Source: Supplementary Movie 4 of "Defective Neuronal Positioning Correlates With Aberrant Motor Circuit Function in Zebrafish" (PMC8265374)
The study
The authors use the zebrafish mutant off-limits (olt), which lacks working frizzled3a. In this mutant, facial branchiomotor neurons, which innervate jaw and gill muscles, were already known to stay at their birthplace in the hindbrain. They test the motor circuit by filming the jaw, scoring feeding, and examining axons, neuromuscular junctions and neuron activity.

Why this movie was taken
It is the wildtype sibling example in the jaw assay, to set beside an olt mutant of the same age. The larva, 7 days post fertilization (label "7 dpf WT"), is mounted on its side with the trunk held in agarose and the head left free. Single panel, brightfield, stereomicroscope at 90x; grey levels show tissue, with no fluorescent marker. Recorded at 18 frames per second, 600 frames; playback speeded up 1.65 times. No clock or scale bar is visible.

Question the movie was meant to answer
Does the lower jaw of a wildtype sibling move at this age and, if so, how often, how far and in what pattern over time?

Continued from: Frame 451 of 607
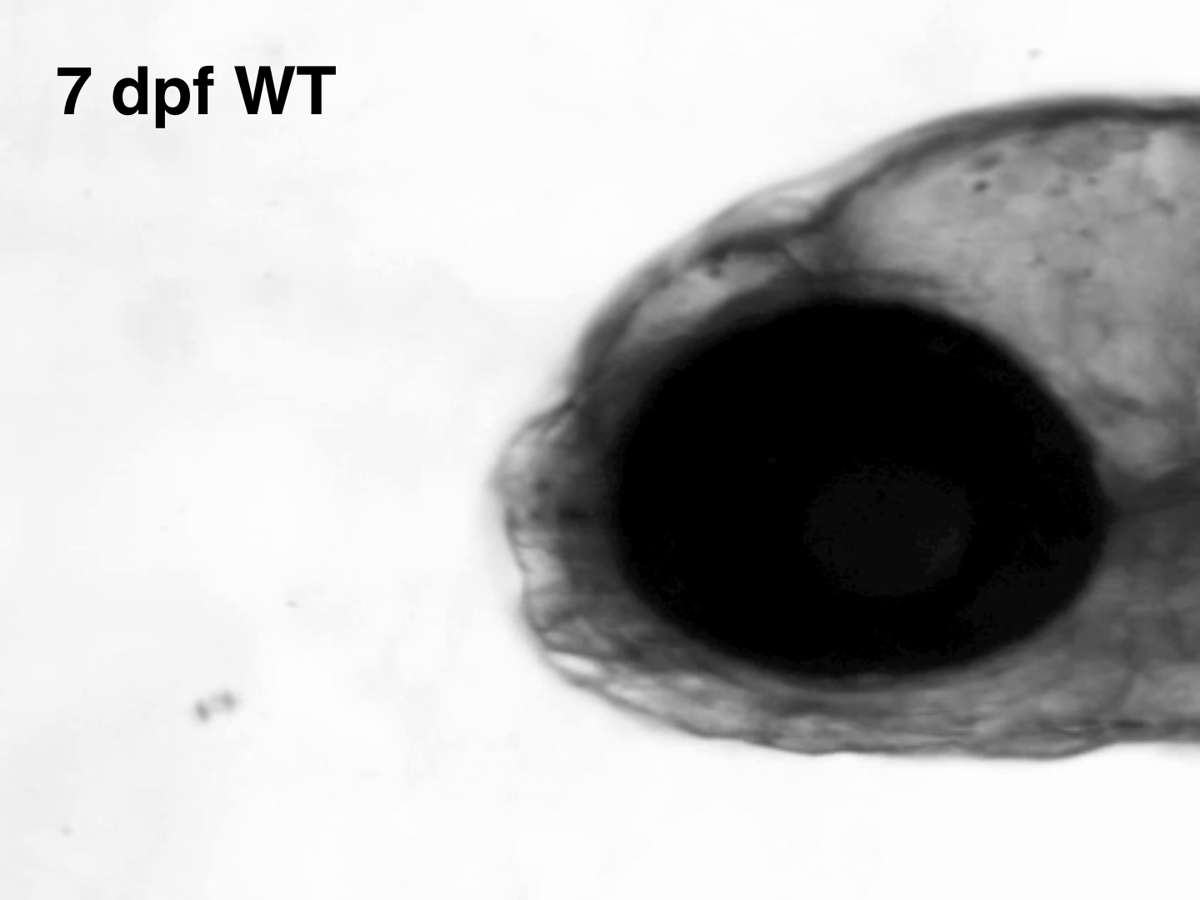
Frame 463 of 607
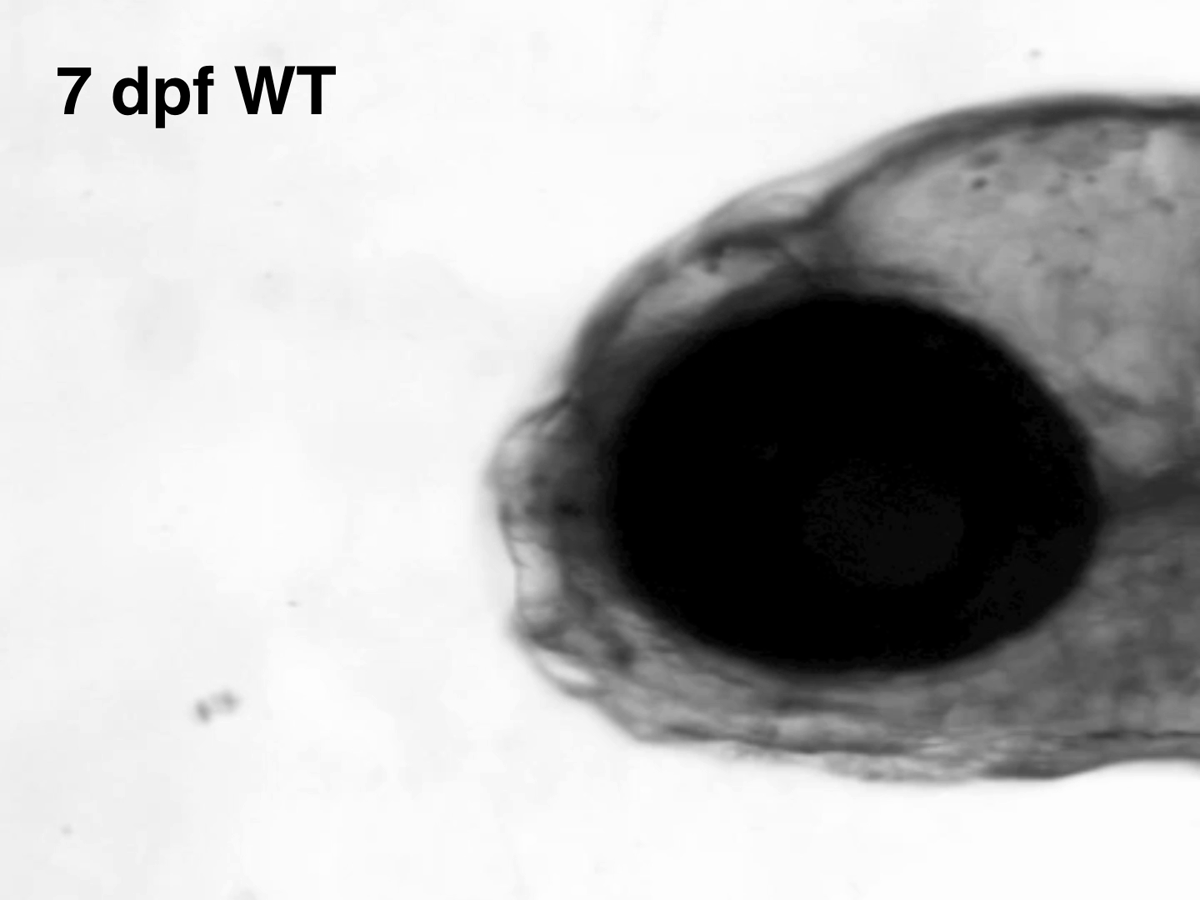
The hyoid region lowers again, and this time the mouth opens with it. Over the first 0.33 s the ventral wall beneath and behind the eye drops by about 4% of the eye's length and smooths, and a small gap appears below the snout. By 0.67 s the jaw tip has swung down to a clear gape, and the front floor has deepened too, sloping steeply behind it. The lift of the last interval thus came just before a jaw opening, as if the floor is raised first and released while the jaw drops.

The interhyoideus has probably relaxed, perhaps with active depression by a muscle such as the sternohyoideus. Floor lowering while the mouth opens would suit drawing water in, though no flow is visible. This gape comes about 1.7 s after the previous wide one, but missed strokes and only two events cannot set a rate.

As the mouth opens, the snout rises by about 2% of the eye's length and the eye comes forward with it. The head is recovering part of its downward tilt, so this eye movement is largely carried by the head.

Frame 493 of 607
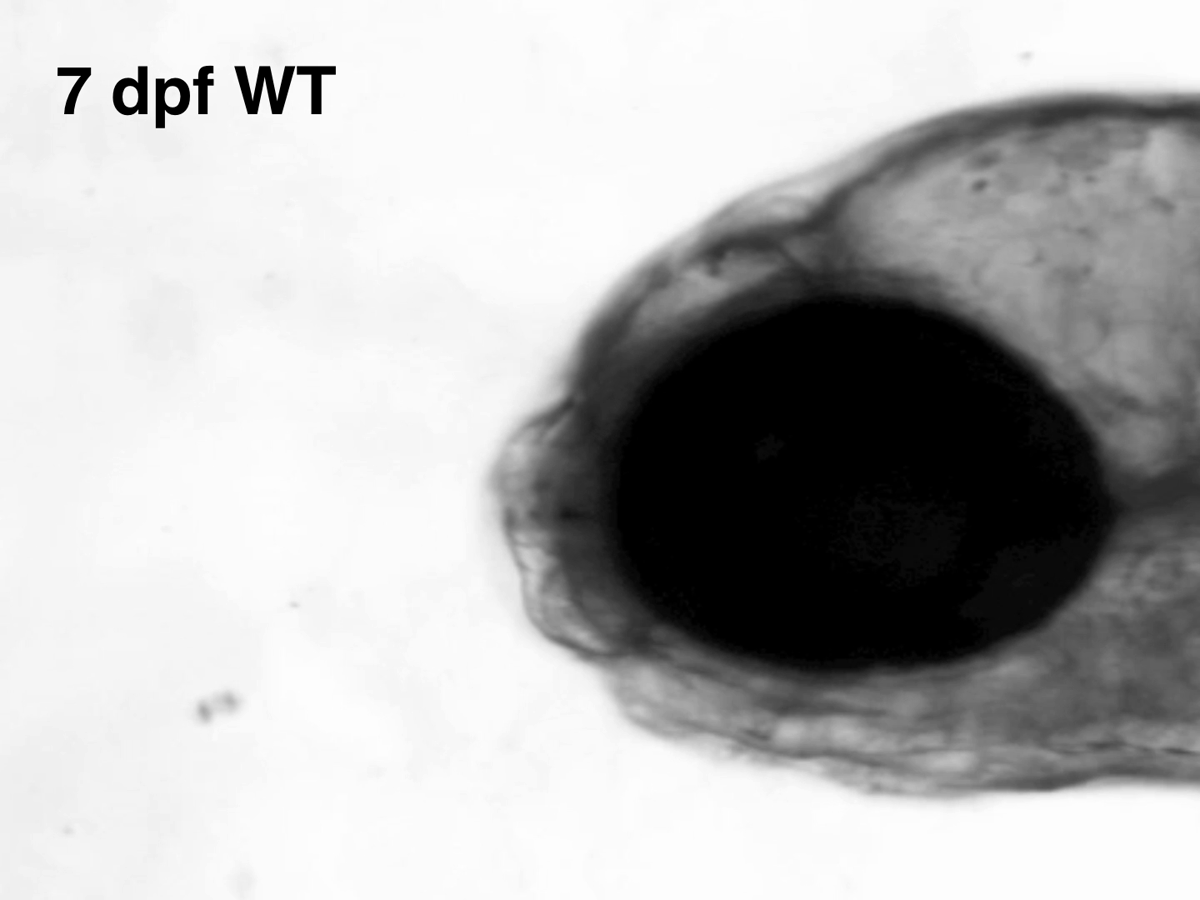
The jaw circuit closes the mouth promptly, and no opening is caught in the next 1.3 s. Within the first 0.33 s the jaw tip tucks back against the snout, while the ventral wall beneath and behind the eye drops and fills out. At all five pictures the jaw is closed over a full, convex floor, with only small changes in its contour, and it ends in a deeper tuck with the snout dipping slightly. Sustained adductor tone with a relaxed interhyoideus would look like this, and so would a passive resting posture. A pause is not proven, however: strokes much shorter than the 0.33 s between pictures could have been missed. Another 7-day larva from this study opens its mouth about every 0.8 s for only 0.1 to 0.2 s at a time, and pictures as sparse as these would also show it closed for several in a row.

The wall beneath the eye has filled beyond its previous position, so it was still partly raised when the jaw tip lowered.

As the jaw stays closed, the eye's rear edge drifts slowly rearward and its lens view fades while the braincase barely moves, which favours extraocular muscles over coupling to a jaw stroke.

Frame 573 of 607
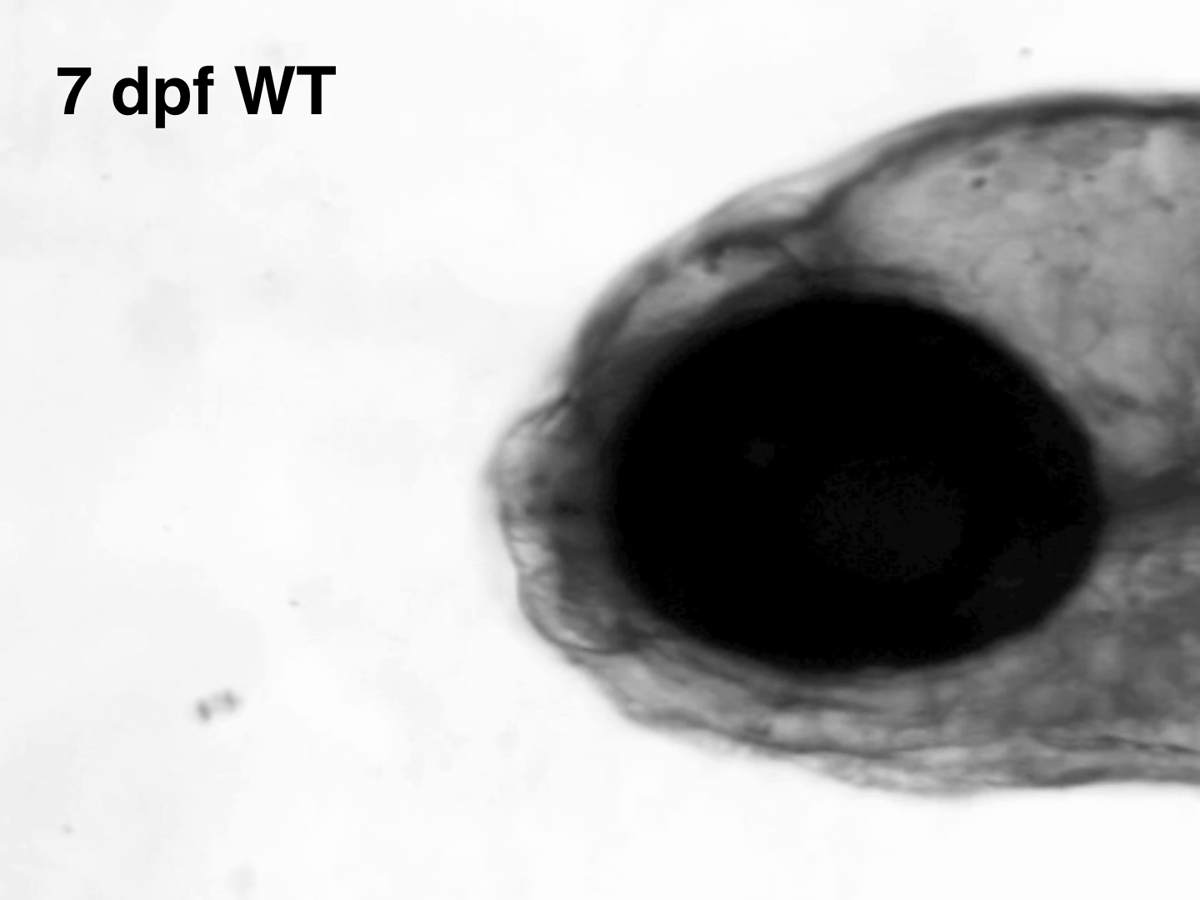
The jaw circuit opens the mouth at least four times in about 4.4 s, so the larva is beating again rather than resting. After two closed pictures it opens moderately at 1.0 s, closes for three pictures, opens clearly at 2.3 s, shuts, opens clearly again at 3.0 s, and after a partial gap does so once more at 4.1 s before closing now. Two of these openings are only about 0.67 s apart with a closed jaw between them, so a full cycle can be at least that fast here. The longer spacings of 1.1 to 1.3 s may hide strokes between pictures.

At the last two clear openings the ventral wall beneath and behind the eye lifts, though far less than in the exceptional strokes earlier, and just before the partial gap the floor is lifted with the jaw tucked and the wall behind the eye full. Protractor hyoideus drive that raises the floor and then lowers the jaw would probably produce this order, with the adductor closing each stroke.

During the last opening the eye's rear edge steps forward and the eye keeps that angle as the jaw closes; the earlier openings brought no such step. That again favours extraocular muscles over jaw coupling alone.

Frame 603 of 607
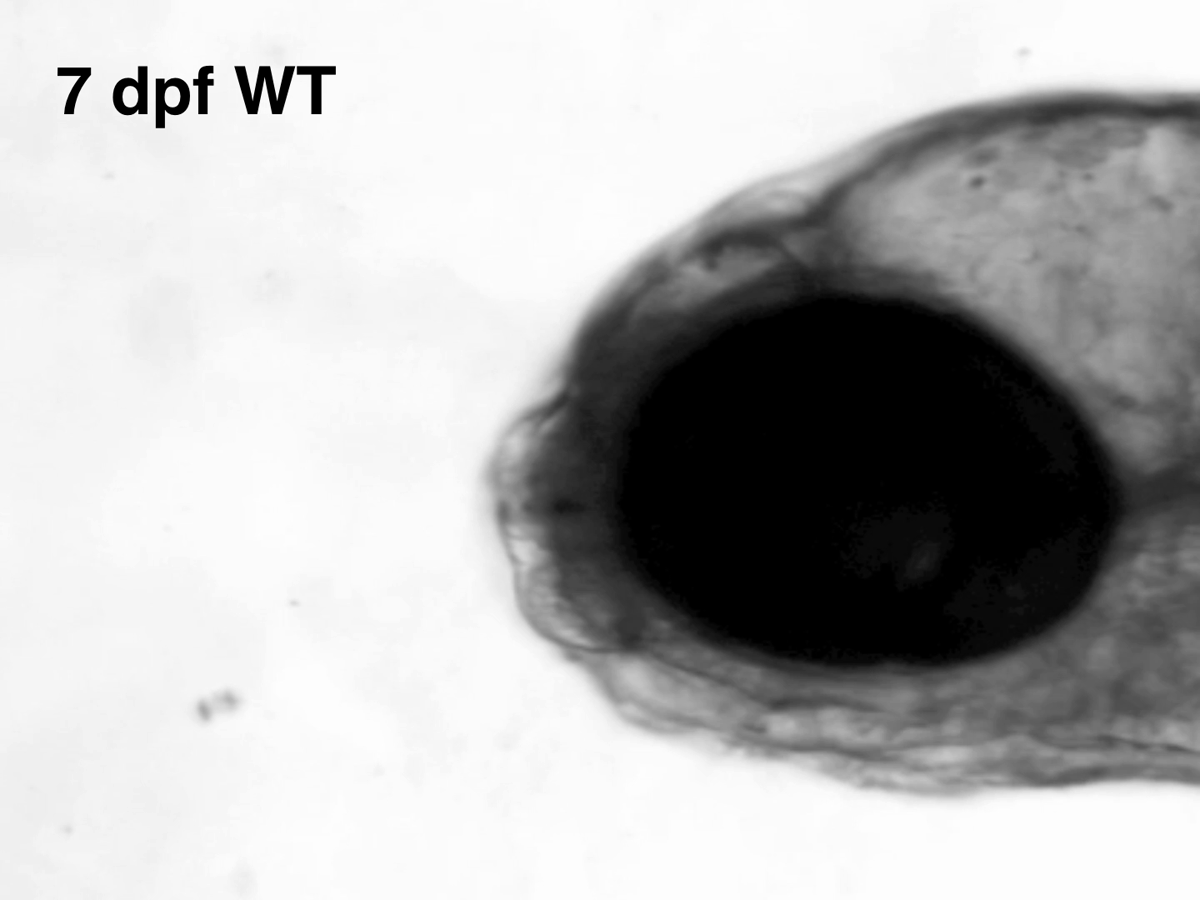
The jaw circuit keeps the mouth nearly closed at three pictures over about a second, then makes one small opening and closes again. A small gap beneath the snout appears at about 1.3 s, as the jaw tip drops and the front floor flattens; it is absent 0.33 s before and after, so this stroke lasted under about 0.67 s and its peak may have been missed. A short protractor hyoideus burst, followed by adductor contraction, would probably explain it. It comes about 1.7 s after the previous clear opening, but strokes missed in between could make that spacing misleading.

The eye hardly turns as the jaw drops. At closure its rear edge steps rearward and its front edge forward, so its outline lengthens by about 6%, and its lens glint returns. The last step went the opposite way. An outline growing at both ends fits a turn by extraocular muscles, not a pull from the jaw.

This wildtype larva clearly moves its jaw and opens it repeatedly. It offers a reference for olt, but pictures only every 0.33 s give a minimum count and cannot separate weak strokes and pauses from a brief, regular beat.

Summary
The larva moves its lower jaw and hyoid floor as a linked lever pump. In zebrafish, the trigeminal-driven adductor mandibulae closes the mouth. The protractor hyoideus, partly driven by facial motor neurons, raises the hyoid and lowers the jaw (PMC2270811). Over about 33 s of real time the movie supplies only about 100 different pictures, one every 0.33 s. They catch about 22 openings, spread through the whole movie, with a clearly open mouth in about one picture in five. Successive openings were sampled mostly 0.7 to 2 s apart, the closest 0.67 s (frames 535 and 547). Wide gapes usually came with the ventral wall lifted, and the floor had filled out by the next closed pictures, sometimes with a deep tuck. Around 23.7 to 25.7 s the floor was lifted far more than elsewhere while the head pitched downward, and the snout stayed slightly low afterwards. These movements fit hyoid muscle contraction and release, though no muscle, neuron or water flow was resolved.

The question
The movie answers this partly. A 7 dpf wildtype sibling clearly moves its jaw: the mouth is open at, for example, frames 33, 93, 117, 191, 311, 335, 353, 401, 433, 535, 547 and 567, and closed or tucked between them. The minimum frequency is about 0.7 openings per second; the true one is probably higher. Another 7-day larva in this study, filmed more finely, opened its mouth 43 times in 33 s (about 1.3 per second), for 0.1 to 0.2 s each time. Thinned to one picture per 0.33 s, it too shows part-openings and closed runs of several seconds. The irregular pattern, graded strokes and pauses here may therefore come from sampling. Amplitude is only relative, without a scale bar. The matching olt movie, sampled equally sparsely, shows a wide gape in about 4 of 99 pictures, against about 21 of 100 here; one larva of each cannot establish the difference.

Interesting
1. Jaw and hyoid floor appear to move in sequence. In several pictures the floor beneath the eye is lifted and the wall behind the eye is full while the jaw is shut or nearly so (frames 81, 245, 373, 555). Wide gapes follow with the rear wall drawn up, and tucks with the floor full. This could push water toward the gills and then refill the mouth. I am fairly sure of the postures, less of their order and not of their function. High-speed tracking with particles in the water, then ablating facial motor neurons, would test it.

2. One episode was exceptional (frames 427 to 457): the floor rose by about 7% of the eye's length, fell, rose again and fell, while the head tipped down. It may be a swallow, a struggle or an unusually strong pumping stroke, and part of the movement is the head's own. Confidence is low, from a single event. High-speed filming with calcium imaging of hypobranchial, facial and spinal motor neurons could show which fire.

3. The eye's rear edge stepped forward or back by 3 to 5% of the eye's length with little or opposite movement of its front edge, at openings, at closures and with the jaw shut (frames 27, 233, 281). Extraocular muscles probably turned it, as in the spontaneous saccades known in zebrafish larvae (PMC5050213); confidence is fairly high. Small dips of the snout and eye with the jaw stroke are separate. Tracking both eyes from above would confirm this. It also matters for jaw scoring, because the eye is a poor fixed reference.

